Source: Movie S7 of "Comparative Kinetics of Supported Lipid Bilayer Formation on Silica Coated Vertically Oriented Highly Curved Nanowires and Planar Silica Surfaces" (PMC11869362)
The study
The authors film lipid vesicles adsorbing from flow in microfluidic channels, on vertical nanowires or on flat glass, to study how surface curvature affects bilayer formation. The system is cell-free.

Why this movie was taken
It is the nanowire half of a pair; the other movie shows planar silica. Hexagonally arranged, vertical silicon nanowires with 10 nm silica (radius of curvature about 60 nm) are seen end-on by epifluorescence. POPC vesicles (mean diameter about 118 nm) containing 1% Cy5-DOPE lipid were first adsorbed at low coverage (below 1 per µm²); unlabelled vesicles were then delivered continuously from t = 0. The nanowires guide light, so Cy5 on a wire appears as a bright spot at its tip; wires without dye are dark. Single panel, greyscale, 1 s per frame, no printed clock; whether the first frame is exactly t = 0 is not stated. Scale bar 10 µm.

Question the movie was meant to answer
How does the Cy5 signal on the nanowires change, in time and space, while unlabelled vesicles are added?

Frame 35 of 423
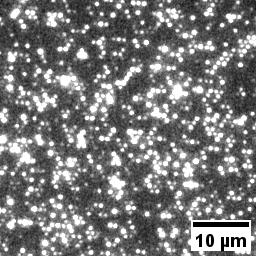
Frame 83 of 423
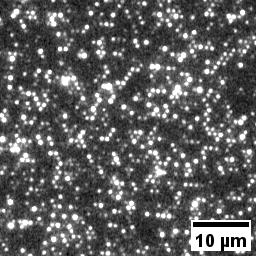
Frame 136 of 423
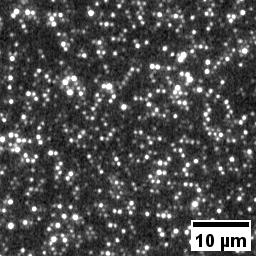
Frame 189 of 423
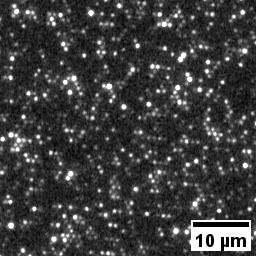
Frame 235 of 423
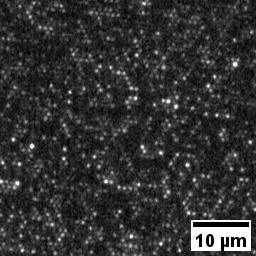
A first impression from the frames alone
Single wires jump in Cy5 signal within a second or two, long before the membrane connects. Frames: isolated wires brighten abruptly and hold the gain while adjacent wires hardly change. The notes count about 60 to 100 per interval, with gains beside a losing neighbour no commoner than chance, and far fewer such jumps in the planar movie. Bleaching cannot brighten a wire. Inference: vesicle rupture onto a wire may bring dye into better optical coupling, so the guided signal would report a hidden rupture step; capture of labelled vesicles is the alternative.

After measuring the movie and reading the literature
Nanowires suddenly brighten before the membrane connects
Single silica-coated nanowires suddenly light up, almost all after about 42 seconds and well before the membrane joins up at about 220 seconds; the jumps are real and rare on flat silica, but the authors already plotted and explained such jumps from this same movie, and their cause is not proven.

The first reader saw single wires brighten abruptly and stay bright long before the membrane connects. That is confirmed for this movie: 165 strict upward steps on 156 of 2,137 wires between frames 48 and 209, of which 113 have quiet neighbours. Most are complete within a frame or so (82 of 105), and 88 of 90 hold at least 10 s. Only 47 of 165 stay clear of saturation, so sizes are rough.

What is not tested comes first. No marker of vesicle contents and no buffer-only run exist, and floor dye is not seen directly. Rupture is therefore inferred.

Three measurements narrow the cause. Timing: one isolated jump occurs in frames 8-42 where about 31 would be expected, although injected steps of 80 units are recovered there at 90% or better in every brightness class. Place: 79 of 96 jumps fall on wires with some prior signal, about seven times the rate of dark wires, but only about twice where neighbours are brightest. Surface: planar silica gives 22 rises against 1,397 falls, though it is imaged by TIRF.

Several results cut the other way. Seventeen isolated jumps start from background, and the gain barely follows the prior level, so a fixed multiplication of existing signal is not supported. Abrupt falls do not switch on at frame 43. Jumps are not followed by jumps nearby 3-15 s later. Nearest neighbours do jump together more than chance, 19 pairs against 2.0; the pictures show that much of this is halo around a few very bright arrivals on dark ground, whose halo fades smoothly as a many-dye particle would. Those few may be captured labelled vesicles. And 114 of 169 rises do not exceed the spot's earlier maximum, so blinking is excluded mainly by timing.

On balance, local rearrangement of dye already on the sample is likeliest, about two in three. Whether it came from a vesicle on the wire or from the floor cannot be told.

The paper already holds the finding. Figure 4a plots sudden rises on three wires of this movie, two of them initially near background; Figure 4c names the class and attributes it to nearby vesicle collapse and patches reaching the wire. One wire I measured resembles their NW 4. Figure S3 shows only the later state. What is left is statistics: the late onset, the preference for wires with signal, and no excess neighbour loss. They rest on one saturated, compressed movie, so interest is low. Co-labelled contents, and buffer alone over loaded wires, would decide.

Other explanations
1. Capture of residual labelled vesicles (about 18% as the main cause; may well explain some events). For: dark wires jump (17); several very bright arrivals at frames 55, 101 and 135 come up from a dark background, and the halo on their neighbours fades smoothly, as a many-dye particle would; delay could be channel dead volume; carry-over not measured, though the reservoir was washed five times. Against: preference for wires with prior signal; in S3, where capture is known, the detected rate falls with prior signal (277 to 111 per 10,000), but S3 noise and thresholds differ, so this is weak; S8 shows no such arrivals above the earlier record.
2. Transfer from neighbouring wires (about 3%). Against: no excess loss.
3. Cy5 blinking or dark-state recovery (about 7%). For: 114 of 169 image-detected rises (frames 48-140) do not exceed the spot's whole earlier maximum, so level alone cannot exclude a return; wire-based, 120 of 165 do exceed it. Against: 1 early event vs 30.7 expected; rare on planar silica; 141 of 169 exceed the previous 30 s vs 9 of 22 planar.
4. Saturation, halo, drift, display (about 4% as the main cause). For: 118 of 165 touch saturation; halo makes false neighbour jumps. Against: dark-to-bright steps clear by eye, no drift.
5. Relief of self-quenching: not separable from the favoured family.

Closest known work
PMC11869362 (source, opened): nearest; same movie, event and broad explanation. What is left: population counts, late onset, prior-signal preference.
PMC12322720 (opened, passages): single-fluorophore binding on lightguiding GaP wires, signal varies with axial position; no vesicles or rupture.
PMC2680641 (opened, passages): POPC rupture on SiO2, critical coverage, ensemble QCM-D; no wires or single-vesicle steps.
PMC8631473, PMC10934797, PMC7829981 (search listing only, not opened): fusion-pore TIRF and nanowire assays.

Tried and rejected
- Fixed multiplication of prior signal: ratios 2 to 35, rejected.
- Spreading between wires: isolated jumps 9 pairs vs 8.3, but that set excludes joint events by design; redone with all 165: 25 pairs within 2 s vs 4.6, 18 at 3-15 s vs 22.5. The same-time excess is nearest-neighbour (19 vs 2.0) and the images show shared halo; real joint gains not excluded.
- My earlier draft put the prior-signal effect at tenfold; pooled counts give sevenfold.
- Mirrored falls show no same-time excess (5 vs 6.2), but lack sudden very bright cases, so they do not clear the halo.
- All jumps single dyes: 24 of 67, rejected.
- Unequal look-back in the first planar comparison, redone.
- A check failed on syntax.

